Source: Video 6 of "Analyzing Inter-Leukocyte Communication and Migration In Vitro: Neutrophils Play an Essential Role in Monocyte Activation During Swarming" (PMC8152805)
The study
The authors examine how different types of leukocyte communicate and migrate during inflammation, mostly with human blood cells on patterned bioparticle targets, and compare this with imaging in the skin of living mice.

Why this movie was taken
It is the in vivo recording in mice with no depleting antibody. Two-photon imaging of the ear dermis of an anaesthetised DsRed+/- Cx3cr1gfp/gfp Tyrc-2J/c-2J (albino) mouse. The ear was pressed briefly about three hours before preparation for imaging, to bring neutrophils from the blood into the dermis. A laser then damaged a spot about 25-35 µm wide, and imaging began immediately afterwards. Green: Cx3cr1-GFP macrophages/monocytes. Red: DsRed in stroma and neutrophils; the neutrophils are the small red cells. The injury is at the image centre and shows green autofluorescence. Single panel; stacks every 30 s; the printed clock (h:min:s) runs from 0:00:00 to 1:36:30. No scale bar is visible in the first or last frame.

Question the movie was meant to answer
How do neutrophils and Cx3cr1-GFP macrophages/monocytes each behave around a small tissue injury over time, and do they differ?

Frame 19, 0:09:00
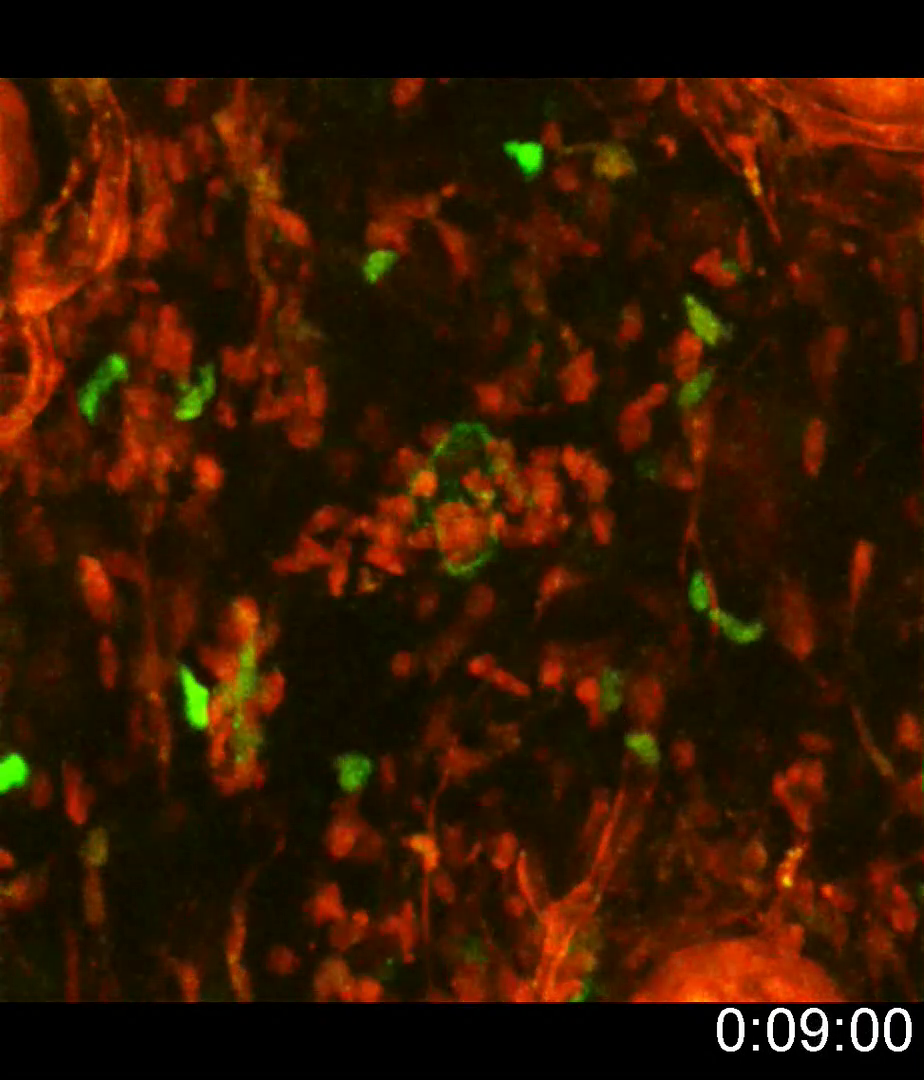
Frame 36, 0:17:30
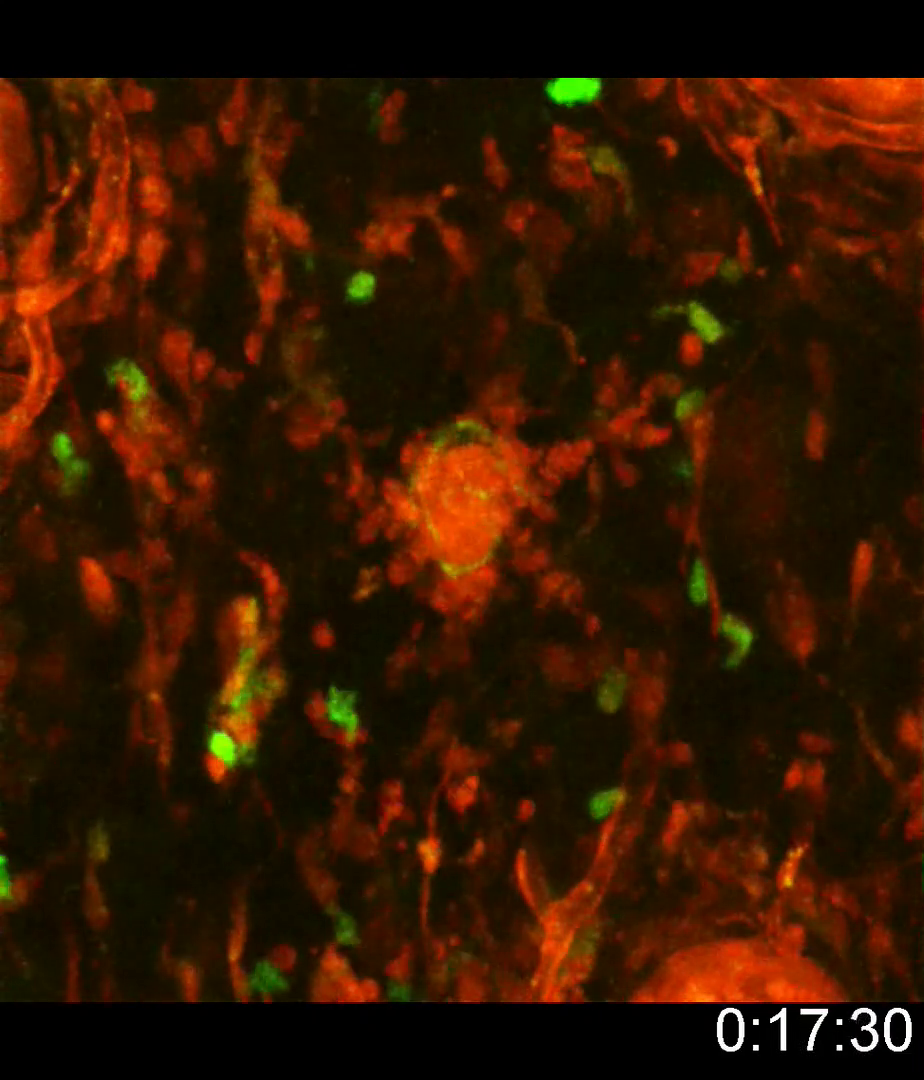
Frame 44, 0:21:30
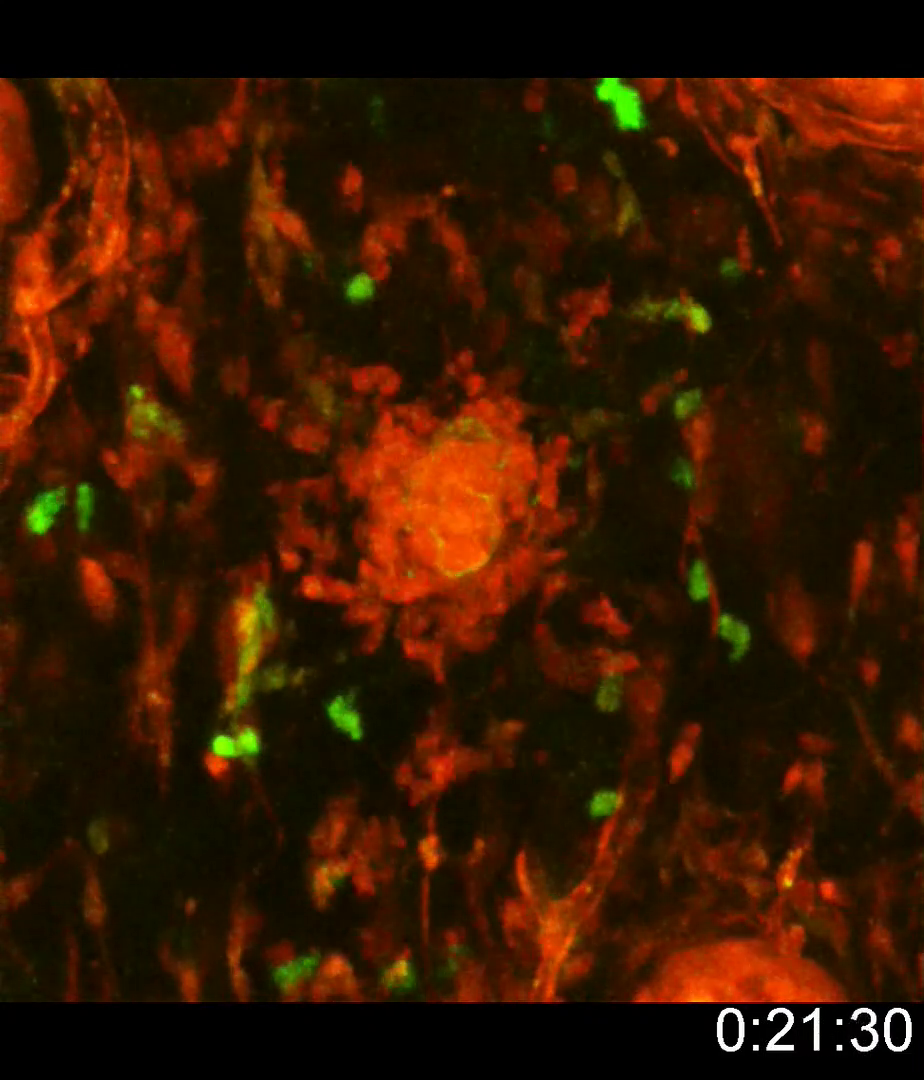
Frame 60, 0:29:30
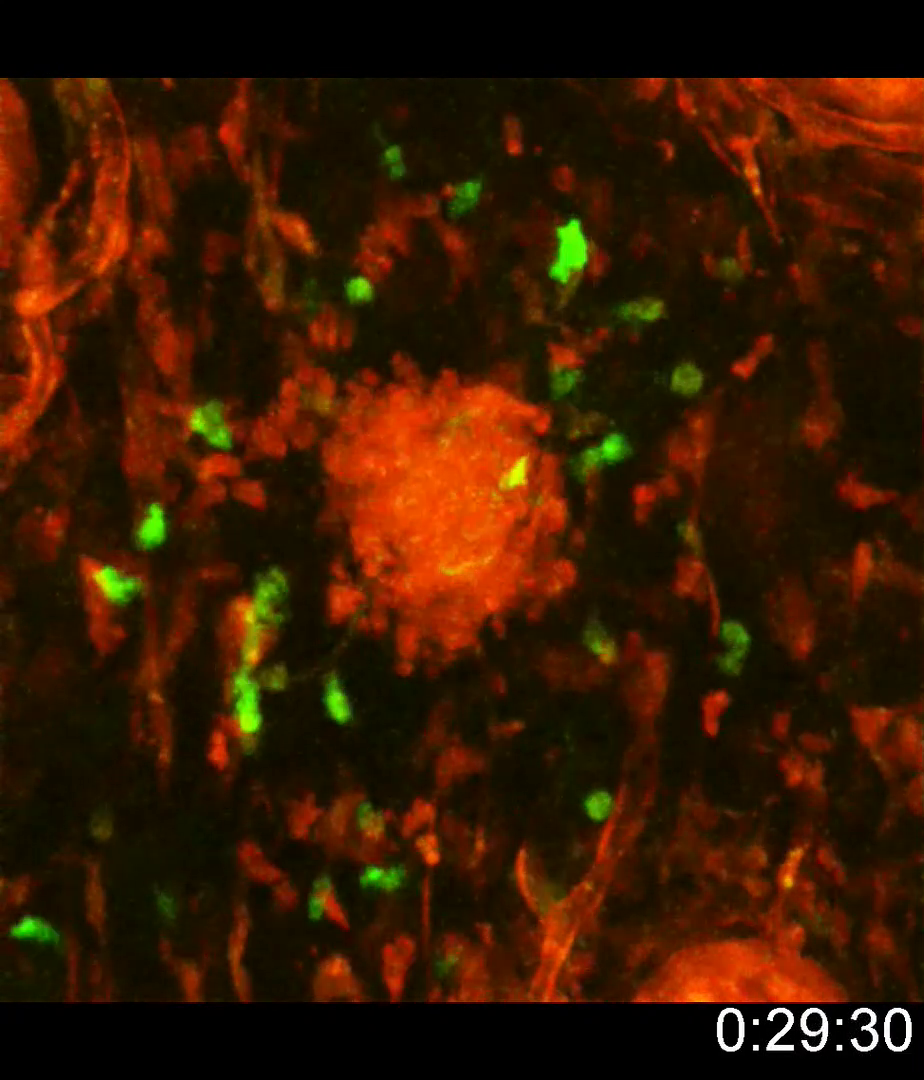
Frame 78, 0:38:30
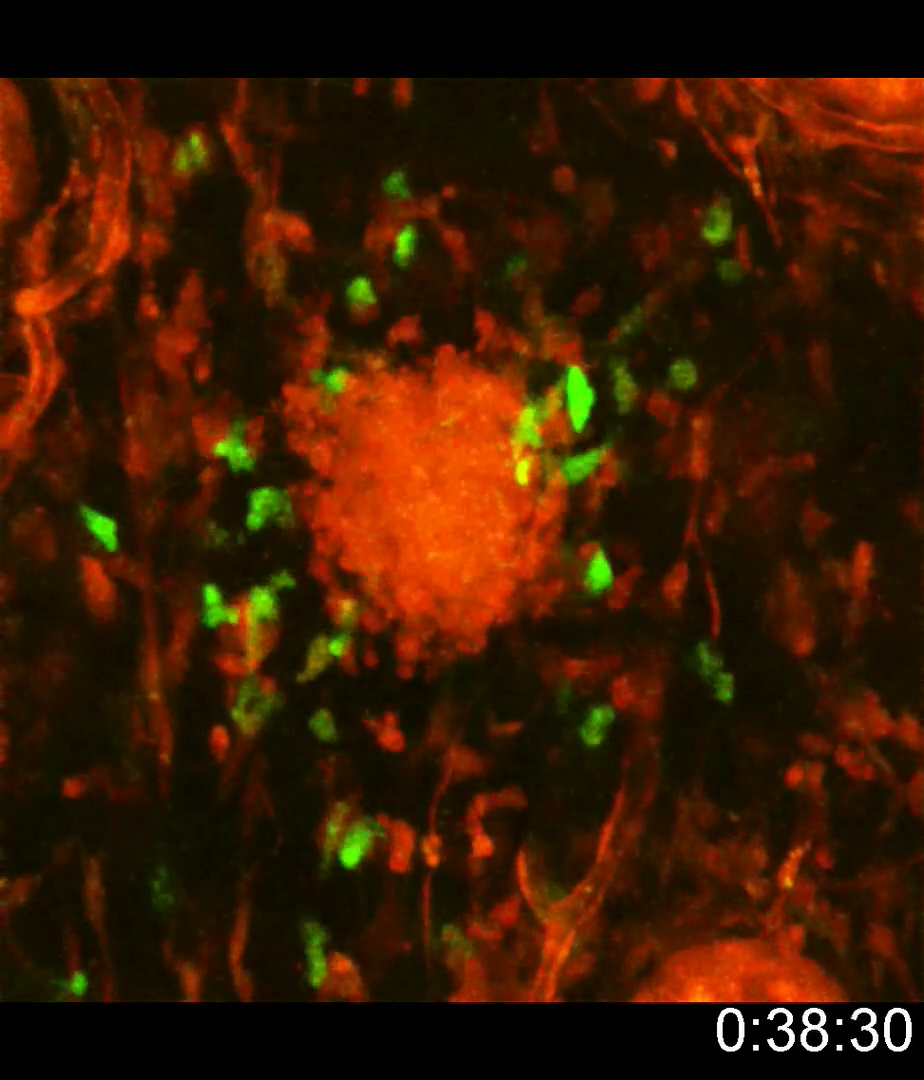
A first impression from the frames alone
GFP cells on different sides switch behaviour in nearly the same few minutes, just as the neutrophil mass fills and pauses. Frames: the bright GFP cell above drifts away from the wound until about 21-22 min, then turns and runs almost straight toward the swarm. At about 19-22 min a previously sessile GFP cell at upper right stretches out and leaves its place. At about 21:30-24:30 the elongated lower-left cell puts out a branch on the wound side, and cells at the left edge start moving inward. Neutrophil growth pauses at about 22-25:30. Inference: such synchrony at different distances and directions fits a signal released when the lesion core is packed (neutrophil chemokines, LTB4, death products) better than a front spreading slowly from the laser damage at time zero. The background does not describe this onset. Only a few cells support it, and some GFP cells on the right respond later.

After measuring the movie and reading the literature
Macrophages turn toward wound as neutrophil rush peaks
In one mouse ear wound, 6 of 15 hand-followed green macrophages or monocytes, on several sides, began moving toward the injury within about three minutes of each other, around or a few minutes after distant neutrophils began rushing in, while the other nine began earlier, later or not clearly at all.

The tests that would settle this could not be run: there is one wound with neutrophils, and no blockade. The lag I could test is unresolved.

Macrophages and monocytes often reach a sterile wound after neutrophils, but when each cell decides to go is rarely timed. The first reader saw green cells on different sides switch within minutes, as the neutrophil mass filled and paused.

Most named events are real. The top cell turns toward the wound at about 21.5 min; the upper-right cell, long stationary, puts out a process at 17:30 and leaves at about 22.5; three left-side cells start at 21-22.5; the elongated lower-left cell branches by 23:30. Synchrony is limited: 6 of 15 hand-followed cells start in 20-24 min, one earlier, six later, two not clearly by 39 min. Only 1 of the 6 nearest is in that cluster, against 5 of 9 farther cells, so distance does not delay onset. The clustering test (p=0.013) is post hoc. Across 63 automatic tracks inward velocity half-rises at 23.5 min (14.5-25.5), and an independent green flow measure climbs gradually from 15-21 min.

The proposed trigger is weakened. The pause at 22-25 min is real, but the first green changes precede it and fall within the fastest swarm growth, 18-22 min. Red-cell flow outside the swarm shows neutrophils from 60-125 um away starting inward nearly together, half-rise 17 min, peak 20, over by 36-38. Green movement matches best at 5 min later, but the correlation peak is flat and the bootstrap lag spans -2.5 to 8.5 min. In the neutrophil-depleted movie (one wound) there is an injury but no such red flow and no sustained green response. This disfavours damage at time zero acting alone, and suggests a broad neutrophil-dependent signal. That signal and its identity are untested; LTB4 is plausible from other work.

The source already reports that Cx3cr1-GFP cells respond only after neutrophils cluster, and need them; its Figure 4 plots area and mean chemotactic index, not onset, and the supplement adds no in vivo data. A synchronous neutrophil wave peaking at 15 min is known in zebrafish and described as comparable in mouse. The 2013 paper on this model could not be opened.

What remains new is a sharper timing of a known sequence in one wound. Many wounds of different swarm size, with and without LTB4, would show whether green onset moves with the neutrophil wave.

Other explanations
1. Signal at core packing or growth pause (first reader). For: core is bright by 17-20 min; 5 of 13 timed onsets lie at 21.5-23.5, close to the pause start. Against: first shape changes at about 17.5 and population rise at 15-21 min fall before the 22-25 min pause. About 0.15.
2. Slow front from the laser damage at time zero. Against: onset does not increase with distance (13 cells) and V7 has an injury but no sustained response. About 0.05 alone. V7 is one wound, and anti-Gr1 can also affect Gr1+ monocytes (established knowledge).
3. No real clustering: independent responses over 12-45 min, with visible cells picked. For: 6 of 15 only, IQR 21.5-28, wide intervals, gradual green flow rise. Against: inward runs go from 0 (6-18 min) to 2-4 per 3 min; population-wide change in two methods. About 0.25.
4. GFP cells pushed or contacted by inflowing neutrophils. Unlikely for the top cell, which moves about 80 px inward from far outside the swarm; not excluded for near cells.
5. Drift, focus, clipping: drift too small; clipping affects the top cell's early track; z motion in the projection not excluded.
6. Channel bleed-through: tracks use green minus 0.38 red and neutrophil flow masks GFP pixels; unlikely away from the swarm.

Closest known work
Nearest opened: PMC8152805 (source, passages): same delay and neutrophil dependence; left as new is the onset timing of individual GFP cells and its comparison with the neutrophil inflow wave, in one wound.
PMC7372224 (opened): zebrafish laser wound, synchronous neutrophil radial-speed wave peaking at 15 min, described as comparable with mouse; macrophage recruitment linked to swarm cessation in mice. So the neutrophil wave itself is known; macrophage onset is not timed against it in the passages read.
PMC9038224 (opened): review of LTB4 self-amplification; no macrophage onset in passages read.
PMC5489177 (opened): neutrophil LTB4 drives macrophage aggregation in infected zebrafish; different setting.
PMC4182700 (opened): early monocyte entry into mouse scalp wounds over hours.
PMC8298094 (opened): zebrafish swarms; macrophage words only in references.
Not openable: Laemmermann 2013 Nature (PMC3879961 tried), same lab and wound model, cited by the source for the same GFP behaviour, may already hold the timing; PMC6474841 (cloaking). PMC7781602 relay waves: abstract only.

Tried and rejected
Distance-ordered onset: sector and ring step fits too broad to rank; the inverse hand-read relation should not be pressed. Outward-travelling neutrophil front: ring half-rises 17, 16, 17.5 min show no ordered spread. A firm 4-6 min lag: dropped, because bootstrap gives -2.5 to 8.5 min and 79% of GFP resamples exceed 17 min. 'About half of cells': corrected to 6 of 15. Automatic single-hinge onsets were unreliable for several cells (dropouts, identity switches), so frames and kymographs were used. First optical-flow run gave no output and was rerun; its inner ring becomes noise once the swarm enters it. V1-V5, human in vitro, not opened.

